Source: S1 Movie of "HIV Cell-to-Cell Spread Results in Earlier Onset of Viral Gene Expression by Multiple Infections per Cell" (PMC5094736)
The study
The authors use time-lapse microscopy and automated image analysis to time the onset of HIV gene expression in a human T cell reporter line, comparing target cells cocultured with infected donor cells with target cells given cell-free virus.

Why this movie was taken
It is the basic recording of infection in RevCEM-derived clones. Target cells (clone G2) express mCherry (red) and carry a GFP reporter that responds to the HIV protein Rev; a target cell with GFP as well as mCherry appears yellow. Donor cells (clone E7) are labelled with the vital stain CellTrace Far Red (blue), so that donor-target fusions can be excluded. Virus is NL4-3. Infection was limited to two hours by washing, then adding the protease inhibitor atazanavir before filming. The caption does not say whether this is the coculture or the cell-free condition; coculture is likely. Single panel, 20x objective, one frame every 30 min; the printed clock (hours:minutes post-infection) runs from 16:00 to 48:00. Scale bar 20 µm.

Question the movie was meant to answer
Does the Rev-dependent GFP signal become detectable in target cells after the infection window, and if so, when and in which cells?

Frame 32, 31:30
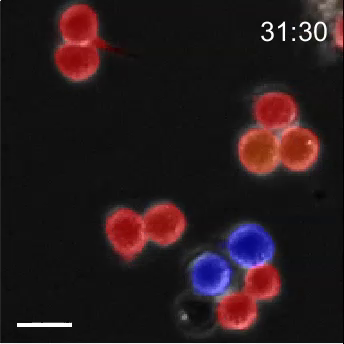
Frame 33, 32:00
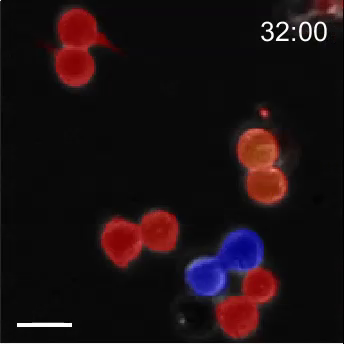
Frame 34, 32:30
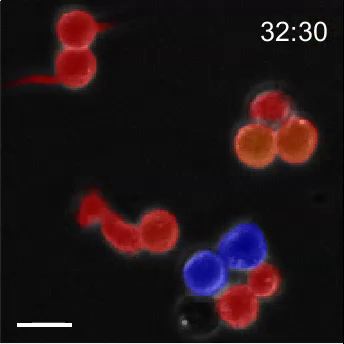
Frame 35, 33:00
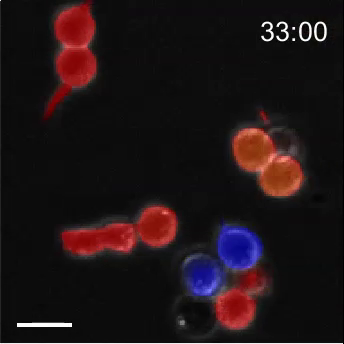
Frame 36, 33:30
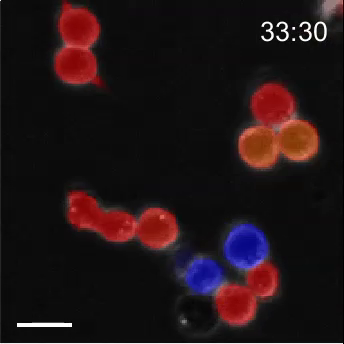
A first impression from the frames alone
Reporter-positive targets stay round while their touching GFP-negative partners keep stretching; in one cell rounding precedes detectable GFP. Seen: the future third reporter cell still has a long tapered process at 28:30, is smooth and round from about 29:30, is first detectably GFP-positive near 31:30, and stays round to 48:00. Its GFP-negative partner repeatedly stretches, bends and compacts over the same hours. The upper group had lobed cells before expression, but its two reporter cells stay mostly round afterwards while still rolling around each other. Established: Nef impairs actin remodelling and migration in T cells, and it comes from early multiply spliced RNA that does not need Rev. Inference: loss of protrusion could be a visible early-gene effect that appears before this Rev-dependent reporter. Counter-evidence: the fourth positive target looks elongated at 47:00, and some negative targets stay round for hours.

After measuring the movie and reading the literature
Some HIV-expressing T cells stop stretching
In two films of cultured T cells, four of six tracked cells stretched less once their HIV reporter came on and two did not, and because three of those four carried a virus with its Nef gene replaced, Nef is probably not needed, although no uninfected film exists and the cause is untested.

The tests that would settle this cannot be run here: there is no uninfected film, and no pair of viruses differing only in Nef. What follows is a count of few cells.

The striking behaviour in the first movie is real in one cell. The right-hand target of the left pair sends a long process towards a donor until 29:00, is smooth and round at 29:30, and rarely deforms again. Frames with aspect ratio above 1.5 fall from 13 of 29 before onset to 1 of 33 after; its touching partner goes from 13 of 29 to 15 of 33. Green signal leaves baseline around 30:30 and rises steadily from 31:30. Rounding thus led detectable GFP by one to two hours, but the cell had also rested, round and GFP-negative, for hours before. One such lead is not evidence of an early-gene effect.

The rest of that movie is mixed. The upper reporter cells were compact before onset, a GFP-negative pair stays round for most of the film, and a donor that gains green extends long processes at 48:00. The movie-wide difference disappears by frames 53-65.

The second movie, MT4 cells with cell-free NL4-3YFP, repeats the tendency in part. Three of five tracked cells stretch less after onset; one barely changes over a short window and one stretches more. Across both movies that is four of six, against none of four control tracks. Only three of six pass p<0.05 singly and none after correction. In frames 17-36, reporter-positive bodies have less thin-process area than negative ones in five of five regions that contain both. Some positive cells still stretch long after onset.

This virus carries YFP in place of Nef. In MT4, then, Nef is not needed for the change that was seen. A contribution of Nef in the first movie, with another cell line and Nef present, is not excluded. Which viral factor or stress acts is untested.

The source paper counts infected fractions and neither tracks cells nor discusses shape. The nearest paper I opened, PMC13170354, shows infected primary T cells with abnormal lamellipodia beside normal neighbours, largely restored without Nef. What is left as new is small: reduced protrusion aligned to reporter onset in cell lines, partly repeated with a Nef-replaced virus. Onset-aligned tracking of many cells with mock, Nef-deficient and Vpr-deficient controls would decide it.

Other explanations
1. Nef-driven loss of protrusion ahead of the Rev reporter (first reader): 10% as the main cause. For: Nef impairs T-cell actin and migration (PMC13170354, PMC4594015). Against: 3 of 5 S2 cells fall with a Nef-replaced virus. Not excluded as a contributor in S1, where Nef is present and the line differs. Test needed and not possible here: same line with and without Nef.
2. Chance quiet spells and few cells: 30%. For: 2 of 6 cells do not fall, the S1 cell had an earlier round spell, a GFP-negative pair is round throughout, no corrected p. Against: 0 of 4 controls fall; 5 of 5 regions agree in S2 f17-36.
3. Reverse selection (rounder or G2 cells express or are detected earlier): 5-10%. Cell cycle not measured. Against: the two S2 left cells stretched in most frames before onset.
4. Imaging artefact (dim processes below threshold, hue change in thin parts, focus, chroma compression, display scaling; some S2 cells jump from hue 0 to about 1.1 in one frame): under 5% for the rounding, which is visible by eye, but it limits onset timing.
Probabilities are judgements and overlap slightly.

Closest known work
NEAREST: PMC13170354 (opened by passages): time-lapse of primary CD4 T cells with HIV IRES-EGFP; EGFP+ cells have abnormal lamellipodia while EGFP- neighbours move normally; delta-Nef almost completely restores shape, with residual blebbing. Same: reporter+ versus reporter- cells in one field. Differs: primary cells, blebbing and 'Rhino' shapes, Nef-dependent, and rounded cells occur in infected and mock cultures alike. Left as new: reduced protrusion aligned to reporter onset in cell lines, also with a Nef-replaced virus.
PMC4594015 (opened): review, infection reduces T-cell migration via Nef; no onset-aligned shape.
PMC3899331 (opened): Vpr causes G2 arrest and long mitotic rounding in HeLa/Fucci2; possible Nef-free route, other cell type.
PMC4690882 (opened): infected cells and syncytia elongate and migrate in 3D gels while syncytia stay rounded in suspension.
PMC2965768 (abstract only): infected T cells can be polarised with Gag at the uropod, so rounding is not obligatory.

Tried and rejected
Watershed splitting cuts stretched cells in two, so AR was re-measured with a two-Gaussian split; frames with swapped or mis-split cells (S1 40, 50, 51; S2 31, 34) were dropped. This was decided from hue or by eye, and further mis-splits are possible. Thin area by pixel hue gave spurious positive pixels early in S1, so thin pixels were given to the nearest cell body. By region, outside f17-36, tiny denominators give meaningless values (S2 edge and left late), so they are not used. No duplicated frames in S1. The bottom S1 target was round before GFP and then lost colour, so it does not test protrusion. The upper S1 reporter cells touch too closely to track. 'Rounding precedes GFP' is dropped as a rule: 1 cell.

